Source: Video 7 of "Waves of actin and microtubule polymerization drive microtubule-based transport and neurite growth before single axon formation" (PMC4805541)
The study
The authors culture hippocampal neurons from embryonic day 18 rats and film them at the multi-polar stage, when several immature neurites grow and retract before one becomes the axon. They study actin waves, previously described growth-cone-like actin structures that travel along neurites, and ask how these relate to microtubules and to transport along them.

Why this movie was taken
It follows one neuron over time in two channels, side by side. Left: F-tractin-mCherry, a marker of filamentous actin. Right: YFP-EB1, which binds the plus ends of growing microtubules, so puncta mark microtubules that are polymerizing. Both panels appear in inverted grayscale (darker means more signal). No drug treatment is mentioned. One frame per minute, with a printed clock from 0 to 49 min; playback is 5 frames per second. Scale bar 8 µm. Cropped images from this recording were also used for kymographs of actin, EB1 and neurite width.

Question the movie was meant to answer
Within the same stretch of neurite, how do EB1 signal and neurite width behave over time in relation to actin waves, and how long do any changes last?

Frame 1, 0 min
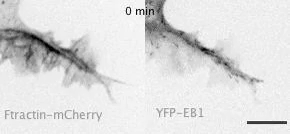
This young hippocampal neuron has yet to choose an axon, and one of its immature neurites runs from the cell body to a fine, forked tip. Two polymer systems build it. Microtubules form the core of the shaft, serving as tracks for motor-driven cargo, and EB1 binds their ends only while they grow. Beneath the membrane, branched and bundled actin filaments push out veils and filopodia. In other work, actin waves have been described as growth-cone-like patches that travel outward along such neurites. The movie asks whether their passage coincides with a wider shaft and more microtubule growth, and how long either lasts.

At the start the shaft is already rich in actin. F-tractin marks dense filaments along it, and ribbed veils fan out several micrometres from both sides, more broadly on one, while the tip carries only thin processes with little F-actin. These veils could belong to one or more waves, but a single frame cannot show travel. EB1 is concentrated in the shaft as streaks and puncta reaching almost to the tip, so microtubules are growing along its length. The veils hold only faint, diffuse EB1, probably mostly unbound protein, suggesting that few microtubules are growing into them.

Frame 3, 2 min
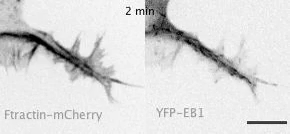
The leading actin-rich region is moving outward, as expected of a wave. Within two minutes the veils along the proximal and middle shaft collapse into narrow, spiky remnants, while new ribbed veils spread several micrometres closer to the fork. Protrusion therefore seems to be shutting down behind and starting ahead, probably through local filament turnover rather than transport of an intact structure. Some veil persists near the cell body, so the rear has not cleared completely.

Behind this front, EB1 forms a denser, more continuous band of streaks, and in the middle shaft F-tractin now outlines two separated edges with EB1 between them. This suggests more growing microtubules in a broadening shaft, although two minutes cannot show whether the change lasts or which comes first. At the tip, one branch lengthens by roughly 3 µm and carries EB1 farther out, so microtubule growth probably reaches into it. The veils remain poor in EB1, as before.

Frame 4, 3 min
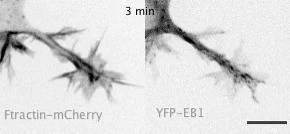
The wave has now reached the end of the neurite and is building a growth-cone-like structure there. F-tractin-marked veils and spikes spread around the distal shaft and fork, while dense actin clears from much of the proximal shaft, leaving two thin edges. There F-actin falls by about half in a minute but EB1 by only an eighth or so, so microtubule growth is outlasting the local actin peak, though only by about a minute so far. Width does not outlast it: the EB1-filled core of the proximal shaft narrows from about 2.1 to 1.5 µm.

At the front, the compact EB1 band splays into separate streaks, some following the lower branch. Growing microtubules probably fan out as the wave opens space. The longer branch keeps its actin, but EB1 no longer reaches as far along it, so growth there has paused or microtubules have shrunk back.

Actin remains active behind the front: the veil beside the cell body collapses into dense bundles, and the proximal shaft puts out a spike roughly 7 µm long. Faint linear EB1 follows this spike, so a microtubule may have entered an actin-driven protrusion, or a bundle may be peeling off the shaft edge.

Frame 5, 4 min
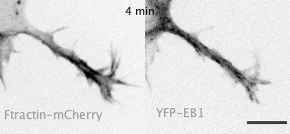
The wave's growth-cone-like structure is reorganizing at the neurite's end: the side veils collapse, leaving dense F-actin in the distal shaft, while protrusion shifts to the fork, where spikes about 5 µm long rise beside the two branches. Filament disassembly and bundling behind the front probably explain this better than simple retraction, since the tip holds its position.

Behind it, F-actin keeps thinning. The proximal spike shortens to about half its length, and the dense bundles beside the cell body give way to a fainter veil. EB1 nonetheless fills the shaft from its base to the fork. The proximal and middle shaft keep the width they had a minute ago, so they are not still swelling. Microtubule growth is therefore outlasting the proximal actin peak, though still only by a couple of minutes, in a shaft that has already lost part of its width there.

EB1 streaks occupy the lower branch and again reach farther along the longer one, so microtubules re-enter it. The new spikes carry only faint, diffuse EB1 and are probably mainly actin-driven.

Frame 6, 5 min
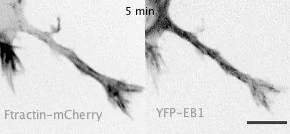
The neurite is now advancing, probably as the wave's actin engages the substrate at the tip. The lower branch extends by roughly 4 µm and the base of the fork moves outward. The tall spikes beside the fork collapse or fold in, while the longer branch thickens without clearly lengthening. F-tractin gathers in dense patches at the base of the fork and in bundles along the lower branch.

EB1 streaks reach farther into both branches, so microtubules are growing into the newly built tip, probably along these actin bundles. The distal shaft, packed with F-actin a minute ago, keeps only two thin edges and loses its veils. F-actin there falls by over 40% in this minute but EB1 by about a quarter, so microtubule growth is fading too, only more slowly. The middle shaft is also slimming slightly rather than widening.

The proximal spike curls into a hook, probably while retracting. At the cell body's margin, a dense new fan of F-actin spikes, carrying some linear EB1, shows that fresh protrusion has started there.

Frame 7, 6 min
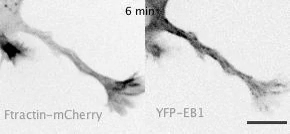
The neurite tip is opening into a broader growth cone, with its F-actin shifting to one side. The lower branch pulls back by a micrometre or so and flattens into pale lobes, while dense F-actin bundles build along the longer branch, which now reaches the edge of the view. EB1 streaks follow that branch, but only faint puncta remain among the lobes, so microtubule growth probably favours the bundled side.

Behind the tip, F-tractin fades to a weak signal along most of the shaft, and the hooked spike is reabsorbed, leaving a low bump. EB1 now declines outward along the shaft: it stays strong proximally, where it has outlasted the actin peak by several minutes, but has lost about a quarter of its signal in the middle shaft over two minutes and about half near the fork, with a modest loss of width. The lag is therefore longest near the cell body.

Beside the cell body, the long spikes collapse into a compact, intensely F-actin-rich patch fringed with short spikes, some facing the neurite. The patch may be contracting or seeding a new wave; its diffuse EB1 gives no clear sign of microtubule growth.

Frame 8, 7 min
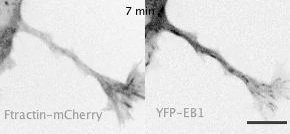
The tip is spreading into a growth cone on both sides of the fork, and growing microtubules now follow on both. F-actin bundles and spikes reach about 2 µm farther on the lower side, while a ribbed veil rises beside the longer branch. Discrete EB1 streaks fan into the lower lobes, where there were only faint puncta, so the bias toward the bundled side that I proposed was at most brief.

In the shaft, F-tractin stays weak, and EB1 streaks are thinning out: the signal drops further in the proximal and middle shaft as the middle shaft slims from about 1.5 to 1.25 µm. Microtubule growth and width are thus both subsiding, a minute or two behind the F-actin rather than persisting unchanged.

Beside the cell body, the compact F-actin patch disperses within a minute into a broader, mottled band along the margin with a faint veil, so its filaments probably disassembled and redistributed. It has not yet launched a wave into this neurite.

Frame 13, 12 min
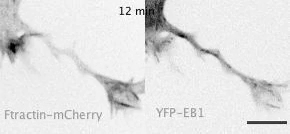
The neurite is settling back after the wave: its shaft slims as microtubule growth subsides. The middle and distal shaft lose EB1 steadily over these five minutes, ending as little more than a single line about 1 µm wide with a few dense segments. The proximal shaft behaves differently: it holds its width of about 1.5 µm and its EB1 streaks until 10 min, with little F-actin, then slims and dims by 11 min. Width and EB1 thus fall together, but later near the cell body than farther out. Fewer growing microtubules probably occupy the narrower shaft, although thinning alone would also lower the summed signal.

The growth cone persists, reshuffling spikes, veils and bundles without clear advance on its visible side. EB1 streaks enter its two sides variably, so microtubules probably probe it repeatedly.

At the cell body, F-actin fans out, fades, then forms two thick bundles about 5 µm long that carry EB1 streaks. By 12 min these give way to a compact patch with a bundle reaching the proximal shaft. This could seed a second wave, but outward travel is not yet visible.

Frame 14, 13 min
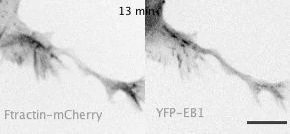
A second wave is probably starting into this neurite, from the actin patch I suspected as its seed. Within a minute the compact patch beside the cell body disperses, and F-tractin instead marks a dense band along the proximal shaft, with a ribbed veil whose bundles reach roughly 6 µm to one side. New assembly next to the old patch probably explains this better than the patch moving intact, and one step is not yet sustained travel.

The proximal shaft broadens at the same time, and its thin EB1 line opens into several separate streaks, while the middle and distal shaft stay narrow and poor in F-actin. Widening and microtubule growth therefore appear together where actin rises, although one-minute sampling cannot order them. Unlike in the shaft veils of the first wave, discrete EB1 streaks enter this one, some along actin bundles, so microtubules probably grow into it.

At the tip, the growth cone's veil collapses into two prongs, with F-actin concentrating along the outer one and EB1 streaks persisting in both.

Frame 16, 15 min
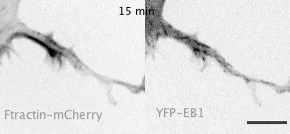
The second wave is now travelling outward, so the proximal patch did seed it. At first the broad veil collapses into thick F-actin bundles while a small actin-tipped lobe appears farther along the shaft. A minute later F-tractin is concentrated in a compact, spiky patch near that lobe, about 3 µm beyond the old veil. Behind it the proximal veil is gone, leaving a smooth, concave edge lined by a dense actin cable, which may be under tension.

The shaft broadens around and just beyond the patch, where F-tractin is moderate. EB1 streaks multiply there, replacing the thin middle-shaft line, and several enter the patch. Widening and microtubule growth thus move outward with the wave, although their order stays unresolved.

The visible growth cone dismantles: its inner prong remains as a thin, actin-poor process, while dense F-actin passes briefly at the view's edge, then fades. It may have collapsed or moved out of view.

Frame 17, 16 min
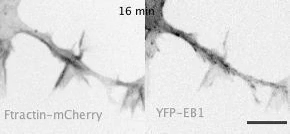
The second wave keeps moving outward: its F-actin-rich centre lies roughly 4 µm farther along the shaft than a minute ago. It now protrudes on both sides, with a thick bundle about 5 µm long edging a thin veil on one side and a similarly long spike on the other. Behind it, the dense cable fades and the earlier spikes disappear, so filaments probably disassemble at the rear while new ones assemble ahead.

EB1 streaks become denser in the middle shaft around the wave. In the proximal shaft, width falls back quickly, from about 1.9 to 1.35 µm, as F-actin drops by 60%, while EB1 loses only about a quarter. Microtubule growth there is again subsiding more slowly than F-actin, so far over a single minute. The new bundle and spike carry mostly faint EB1, but discrete streaks enter the actin-poor prong near the tip, showing that growing microtubules can enter a process with little F-actin.

At the view's edge, a ribbed veil spreads again, so the growth cone I described as dismantling was at least partly remodelling.

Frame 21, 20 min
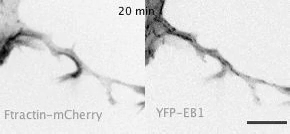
The second wave has stalled and become lopsided: after about 4 µm in the previous minute, its F-actin-rich centre falls back some 3 µm toward the cell body by 18 min and by 20 min lies only about a micrometre beyond where it started. It first fans a broad ribbed veil to one side, which collapses within a minute into a thick actin stalk about 5 µm long, like a short-lived side branch. A minute later the stalk is gone and spikes radiate from the shaft; these then give way to a curved cable and a backward-pointing hook. Contraction or bundling, probably myosin-driven, could explain the bending and the backward shift.

The veil shows mostly diffuse EB1, but linear EB1 signal lines the stalk, so some microtubules probably entered before it was withdrawn. Proximally, EB1 sinks close to its pre-wave level by 17 min, so the lag behind F-actin is short this time. The middle shaft stays broad and rich in EB1 where the actin lingers, then slims by 20 min.

At the cell body, a dense actin patch abruptly builds and sends bundles into the proximal shaft. It may seed a third wave, but travel is not yet visible.

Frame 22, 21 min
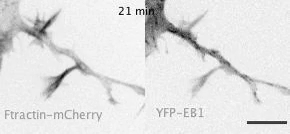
A third wave is probably starting, while the second wave's actin is being diverted into a side process. The dense F-actin patch at the cell body disperses within a minute to a mottled remnant. F-tractin instead marks the proximal shaft, which puts out a small veil on one side and a cluster of spikes on the other, the longest about 5 µm. As with the second wave, disassembly at the old site and assembly next to it could explain this, but sustained travel is not yet shown.

Farther out, the hook straightens and lengthens into a process roughly 8 µm long with a splayed, growth-cone-like end, as the cable along the adjoining shaft fades. The cable may have released tension or fed into this process.

EB1 stays dense in the proximal shaft, which looks slightly broader near the new spikes. EB1 is mostly diffuse in the spikes and side process, so microtubule entry there is uncertain, but it becomes stronger in the actin-poor distal prong, where microtubules probably keep growing.

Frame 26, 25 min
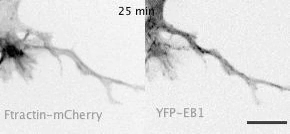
The suspected third wave does not clearly run out along the shaft. Dense F-actin leaves the proximal shaft and appears in the middle shaft within a minute, but that would be a jump of about 9 µm, against the 2–3 µm per minute usual for actin waves (PMC5741660). The second wave's leftover actin was already close to this spot, so renewed assembly there, perhaps joined by the new start, is more likely. Actin then extends toward the fork as a cable at 24 min, with a brief rise in the lower prong. The 8 µm side process is withdrawn to a short spike within a minute, and a long spike appears briefly on the opposite side, so both were transient protrusions.

EB1 streaks multiply in the slightly broadened middle shaft as actin rises, and puncta briefly enter the lower prong. In the proximal shaft, EB1 and width fall back together over about two minutes as actin goes.

At the cell body, a long spike swings toward the shaft, and by 25 min a dense actin patch with fanning bundles forms. An actin strand now bridges it to the shaft and carries EB1 puncta, so microtubules may be growing through it, unless the two processes merely overlap. The patch could seed another wave.

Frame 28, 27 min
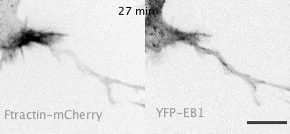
A fourth wave is probably entering the neurite, seeded by the dense patch at the cell body as I suspected. The patch's fan first collapses into a compact mass with a few long spikes while a thinner veil fills the angle between it and the shaft. A minute later dense F-actin occupies the neurite base, some 4–5 µm away, and sends a bundle outward. Renewed assembly at the base probably explains this jump, although contraction could have drawn actin inward; sustained travel is not yet shown.

The base broadens into a wedge crowded with EB1, and EB1 lines the leading bundle. Microtubules are probably growing there, though thicker cytoplasm would also add diffuse signal. The bridge I described no longer stands apart and was probably absorbed as the angle filled.

Farther out, the shaft relaxes: F-tractin fades to almost nothing, and the middle shaft is already thin at about 1.1 µm while its EB1 signal falls by more than a third. A few EB1 streaks remain in a line as sparse as the one before the second wave, so microtubule growth has dropped to its resting level there just as new growth begins at the base.

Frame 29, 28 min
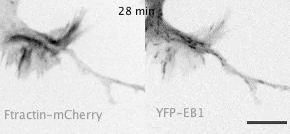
The fourth wave is advancing into the neurite base and opening into a two-sided, growth-cone-like structure, which supports the entry I suspected. In one minute the compact F-actin mass spreads into a ribbed veil reaching about 6 µm on one side, while the leading bundle swings away from the shaft and thickens into a fan of similar length. The densest actin near the shaft now sits some 3–5 µm farther out. Rapid assembly at the edges, with bundling or contraction of the remaining mass, probably drives this; the base now carries curved cables rather than a solid patch.

EB1 resolves into crowded streaks through the widened base, so microtubule growth there is clearer than the diffuse signal previously showed. Discrete streaks also enter the veil, including along its thickest bundle, and finer ones line the opposite fan. Microtubules are thus probably growing into both protrusions. Farther out, the shaft stays slim and actin-poor, with a thin line of streaks, and near the fork EB1 is as weak as at any time so far. The wave's effects remain local.

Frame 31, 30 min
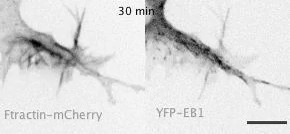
The fourth wave is now travelling along the neurite, and the shaft thickens as microtubule growth builds within it. The fan first breaks into a mottled F-actin mesh with radiating spikes while a thin veil spreads outward along the shaft. A minute later F-tractin marks two cables flanking the proximal shaft, with spikes about 7 µm long near the front, which has moved roughly 3 µm. Filament disassembly and bundling behind new assembly probably produce this pattern.

Crowded EB1 streaks fill the space between the cables and continue toward the fork. The formerly slim middle shaft, now almost as rich in F-actin as the base, broadens from about 1.2 to 2 µm as its EB1 more than doubles. Beyond it, near the fork, EB1 also rises severalfold with a slight widening while F-actin is only about a third as dense as at the base. The effects are therefore no longer confined to the base, and microtubule growth reaches somewhat past the densest actin.

In the veil beside the neurite base, actin condenses into short, crossing bundles and EB1 dwindles to scattered puncta, so microtubule entry there was mostly brief. Faint linear EB1 follows both long spikes, but discrete growing ends are uncertain.

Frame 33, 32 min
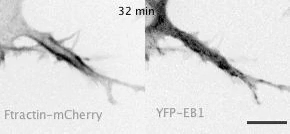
The fourth wave keeps travelling outward while shedding its side protrusions, so its actin becomes largely confined to the shaft margins. The densest F-actin now lies in two cables flanking the middle shaft, some 8 µm beyond its former place near the base, yet the leading edge gains only 2–3 µm in two minutes. The wave is therefore advancing largely by losing actin at its rear. There the meshwork beside the neurite base thins, then clears, opening a gap under the shaft that is spanned by an actin strand reaching back toward the cell body. Disassembly and bundling, perhaps with contraction, probably drive this. The long spikes shorten or vanish, consistent with transient protrusions.

Between the cables, EB1 stays crowded and the middle shaft is clearly broad, so widening and microtubule growth accompany the actin there. The base slims as its veil clears, from about 2.6 to 1.9 µm, yet its EB1 hardly changes, so here width falls with F-actin while microtubule growth lags. EB1 streaks also enter the lower prong from 31 min, while its F-actin stays weak. Microtubules are thus probably growing into the tip ahead of the densest actin. EB1 on the strand is faint, leaving microtubule growth there uncertain.

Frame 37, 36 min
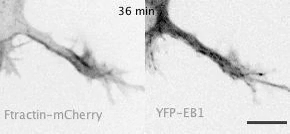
The fourth wave has reached the distal shaft, where it bursts into a growth-cone-like structure, collapses and re-forms nearer the fork. A small side veil grows within a minute into a splayed actin process about 8 µm long pointing back toward the cell body, with fainter veils around it. All of this is withdrawn by 35 min, leaving actin-lined edges around a swollen distal shaft. New veils and spikes then appear up to the fork, so renewed assembly drives progress despite the collapse.

Discrete EB1 streaks reach the end of the transient process, so microtubule entry did not stabilize it for even another minute. The swelling stays crowded with EB1, and a bright EB1 spot enters a new spike beside the longer branch. The proximal shaft holds its reduced width of just under 2 µm while F-actin fades by about a third and EB1 by only a sixth, again showing microtubule growth outlasting the actin.

The strand near the cell body swings up and largely merges with the neurite base, while a fresh actin fan containing EB1 streaks spreads from the cell body margin.

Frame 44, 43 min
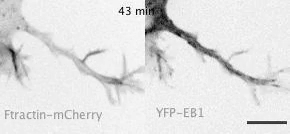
The fourth wave delivers its F-actin to the tip, and the neurite settles back behind it. At 37–38 min two actin cables flank a broad distal shaft packed with EB1 streaks. F-tractin then fades along the shaft, except for a dense burst with a short spike in the middle shaft at 40 min, where EB1 briefly rises too; that burst is gone within a minute or so. Meanwhile F-actin concentrates in the upper prong by 40–41 min, before opening into a growth-cone-like veil at 42 min. A minute later the veil has largely condensed into bundles and spikes, with the main fork some 3–4 µm farther out, so consolidation around the upper prong probably extended the shaft.

EB1 streaks enter all three prongs early and still splay into the fork at 43 min. The distal shaft slims by 39 min and the middle shaft by 42 min, each as its F-actin goes, and their crowded streaks reduce to a narrow line, while the proximal shaft keeps dense EB1 after losing F-actin.

One side twig persists from 38 min, outlasting earlier side protrusions despite weak EB1, and gains F-actin at 43 min. The cell-body fan collapses, then rebuilds into a dense bundle with EB1 streaks, a possible seed for a fifth wave.

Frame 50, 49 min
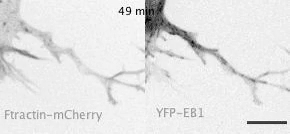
The fourth wave's F-actin leaves the shaft through the upper prong, and the neurite relaxes behind it. At 44–46 min a dense cable runs through the distal shaft into that prong and out of view. By 47 min it has faded from the shaft, though the prong itself stays lined with F-actin for another minute or two. The fork's split now sits roughly 3–4 µm closer to the cell body, probably because the bundled prongs unzip rather than because the tip retracts.

The middle and distal shaft then slim to a narrow line of separate EB1 puncta, so width and microtubule growth again fall together once F-actin has gone. The proximal shaft stays thicker and fairly rich in EB1 despite weak F-actin, although its EB1 drops by about a fifth after 46 min. EB1 also enters its new spur and both outer prongs. The shaft becomes kinked, perhaps as tension drops.

The side twig I called persistent is gone by 44 min; a downward process at the fork lasts throughout.

At the cell body, actin bursts into spikes, condenses, then briefly lines the neurite base at 46 min, but no fifth wave follows. By 49 min a new bundle about 8 µm long carries EB1 streaks.

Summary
This immature neurite is repeatedly remodelled by actin assembling near the cell body and then farther out, probably through local filament turnover. F-actin pushes out short-lived veils and spikes, while the shaft swells and fills with growing microtubules marked by EB1. The first wave is already in the shaft at 0 min and reaches the fork by 3 min. The tip advances and becomes a growth cone by 6 min, and most of the middle shaft's slimming is done by 8 min. A second wave starts at 12–13 min, advances about 2.5 µm per minute to 16 min, then stalls and is partly spent in side processes by 20–21 min. A third start at 20–21 min either fizzles or merges with the second wave's leftover actin, since no steady travel can be followed. The fourth enters at 26–28 min, its front advancing about 2 µm per minute, and reaches the distal shaft by about 36 min and the tip by 40–42 min, its actin clearing from the shaft by 47 min. These speeds match the 2–3 µm per minute reported for actin waves (PMC5741660). By 49 min the middle and distal shaft are slim again. Branches rearranged, but net extension is uncertain because the tip leaves the view.

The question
EB1 signal and width rise in the same one-minute frame where a wave's F-actin arrives. The clearest cases are 13–16 min, when all three move outward together, and 27–30 min. In the middle shaft the second wave raises them for about 5 min (EB1 about threefold) and the fourth for 11–12 min (EB1 about fourfold, width from about 1.1 to 2 µm), roughly as long as F-actin stays. On the way down, width follows F-actin most closely, while EB1 fades more slowly: usually by a minute or two, but by about 10 min in the proximal shaft after the fourth wave. The EB1 rise is not general brightening, because the cell body does not brighten with it. The movie answers partly: which change comes first is unresolved at one frame per minute, and thickness adds diffuse EB1.

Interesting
1. Dense actin patches at the cell body precede the later starts (12, 20 and 25 min), but those at 5–6, 8 and 44 min launch nothing visible here. On patterned neurons, wave timing fitted constant production in the cell body and random distribution among neurites (PMC5372798), so the silent patches may feed other neurites. Moderately sure of the sequence, not the cause. Test: film all neurites and activate Rac locally by light at the base.

2. Microtubule entry does not guarantee a branch. EB1 streaks reach the end of the 8 µm side process withdrawn by 35 min. Stabilization may need sustained entry or adhesion. Fairly sure of entry, less of the reason. Test: image EB1 with a stable-microtubule or adhesion marker, and add low-dose taxol.

3. Width and microtubule growth can separate. At 2–3 min and again at 30–32 min the proximal shaft narrows by over a quarter as F-actin falls, while EB1 drops by an eighth or less. Actin may hold the shaft open, with microtubules that entered continuing to grow after it closes. Tentative. Test: use a volume marker, faster imaging, and separate myosin and microtubule inhibition.

